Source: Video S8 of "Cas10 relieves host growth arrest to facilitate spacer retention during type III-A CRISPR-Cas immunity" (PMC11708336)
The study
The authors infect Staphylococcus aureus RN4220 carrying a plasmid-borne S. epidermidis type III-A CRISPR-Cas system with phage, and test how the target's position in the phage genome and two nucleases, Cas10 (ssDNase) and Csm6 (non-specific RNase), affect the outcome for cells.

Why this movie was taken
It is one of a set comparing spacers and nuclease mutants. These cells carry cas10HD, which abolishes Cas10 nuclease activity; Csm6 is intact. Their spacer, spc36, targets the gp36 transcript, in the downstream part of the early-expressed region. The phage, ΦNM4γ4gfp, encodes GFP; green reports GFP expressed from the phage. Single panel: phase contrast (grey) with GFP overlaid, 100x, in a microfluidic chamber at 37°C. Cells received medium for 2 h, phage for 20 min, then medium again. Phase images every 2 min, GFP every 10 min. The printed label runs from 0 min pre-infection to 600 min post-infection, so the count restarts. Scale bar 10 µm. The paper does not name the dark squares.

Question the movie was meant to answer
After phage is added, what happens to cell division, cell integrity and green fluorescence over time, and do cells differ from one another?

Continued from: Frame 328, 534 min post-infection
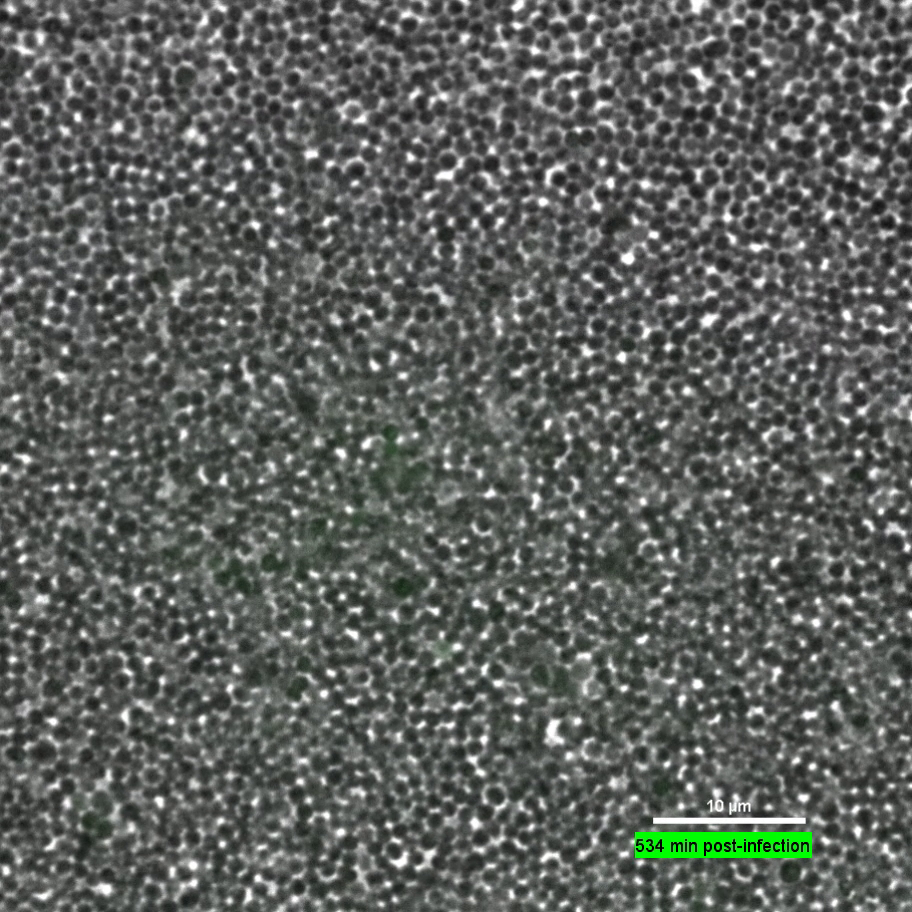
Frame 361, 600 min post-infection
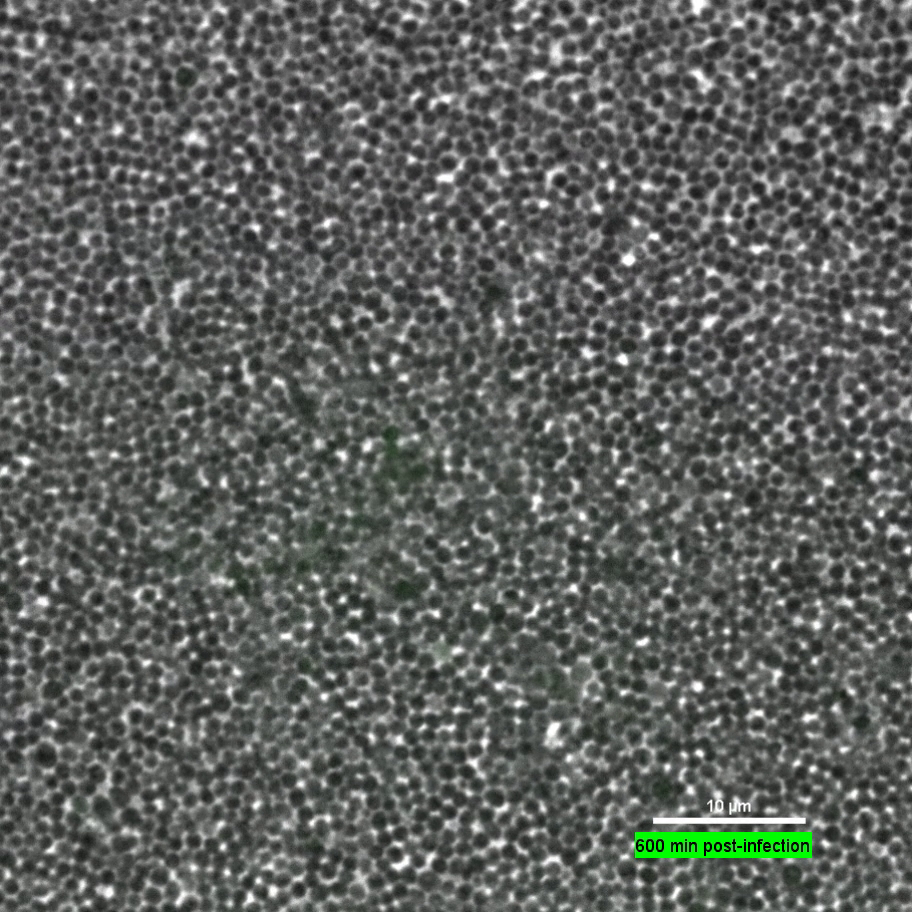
The staphylococci end the movie as a jammed, largely intact sheet, with growth probably limited by space and perhaps nutrients rather than phage. Over these 66 min, about two generation times of the fastest lineages, many cells and gaps in the upper right keep their places, while a few small gaps open or change shape nearby. Local movement therefore continues, but division out of the focal plane cannot be excluded.

Weak GFP remains around the central debris and in a few cocci below it, and both it and the diffuse signal fade further. This supports retention of old GFP with little new synthesis, although focus or bleaching may contribute. The bright gap in the lower mass persists without enlarging, so no lysis spreads from it.

Overall, without Cas10's DNase, nearly the whole population stopped dividing for about an hour after phage arrived; most lineages then resumed and filled the chamber, some cells stayed arrested for hours, and at least one GFP-positive pair lysed while another GFP-positive cell swelled and later divided. Csm6 probably imposed the pause and contained phage, but this movie alone cannot prove that or show that phage DNA was cleared.

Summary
In this system, type III-A immunity senses phage transcription. With Cas10's DNase disabled, target recognition should act mainly through cyclic oligoadenylates and Csm6, which degrades phage and host RNA alike. Before phage, the fastest lineages doubled in roughly 30 min and the whole population in about 80. Within about 12-20 min of phage arrival, before any GFP was visible, nearly every cluster stopped dividing, and cell number stayed almost level until about 70 min. Phage-encoded GFP appeared at 30 min, peaked near 60 min in about a quarter of cells, mostly faintly, then declined. From about 70-75 min clusters that had stalled resumed division, merged by 186 min and filled the field by about 324 min. Fates then differed: the upper-right tetrad grew paler and showed four cells to at least 264 min; a bright GFP-positive pair lysed at about 100-104 min; and a GFP-positive coccus swelled, lost its GFP and split from about 146 to 220 min. GFP never swept through the population. After about 414 min the packed sheet jammed, and a diffuse late GFP haze rose to about 440 min and then faded. Csm6 probably imposed the pause and restrained phage, and most growing lineages probably recovered rather than escaped.

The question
The movie answers most of it. Division stops almost everywhere for about an hour, then resumes in most lineages but not all: clusters are unchanged between 24 and 56 min and form a continuous mass by 186, while the tetrad stays at four. Most cells keep their envelopes, but lysis does occur: the GFP-positive pair loses its outlines by 104 min and leaves remnants in place. GFP is scattered, uneven and transient. Cells therefore clearly differ. Companion movies help with cause. With spc36 and active Cas10 the same pause and recovery occur; with spc36 but no Csm6, nearly all clusters turn bright by 36 min, many cells break down and none regrow, so most cells are probably infected and Csm6 matters. Under spc15 with active Cas10, growth slows but does not stop, so part of the slowdown may come from phage exposure or the medium change; there is no phage-free control. With cas10HD and spc47, arrest mostly persists. GFP brightness may be scaled differently between movies. This movie cannot show phage DNA, and crowding and focus hide single-cell fates after about 264 min.

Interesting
1. Arrest precedes visible GFP and includes cells that never show it, then lifts after about an hour. A Csm6 pulse that ends when target RNA and activator are gone would fit; target-induced Csm6 arrests *S. aureus* lacking Cas10's DNase in other work (PMC7101355). Confidence: high for timing, moderate for cause. Test: phage-free and csm6-mutant controls with a cyclic-oligoadenylate reporter.

2. GFP-positive cells have opposite fates: one pair lyses, while one coccus swells to several times its neighbours' area, loses its GFP and divides into several cells. Expressing phage genes is therefore neither always lethal nor a sign of immunity failing. Confidence: high for both events, low for what decides between them. Test: label phage DNA and FtsZ and follow many GFP-positive cells.

3. GFP starts late in a few cocci, from about 120 and 190 min, around the central debris. Phage DNA left without Cas10's DNase may resume expression, or phage from rare lysis may reinfect. Confidence: moderate for onset, low for source. Test: wash in phage-neutralising serum, and compare with active Cas10.

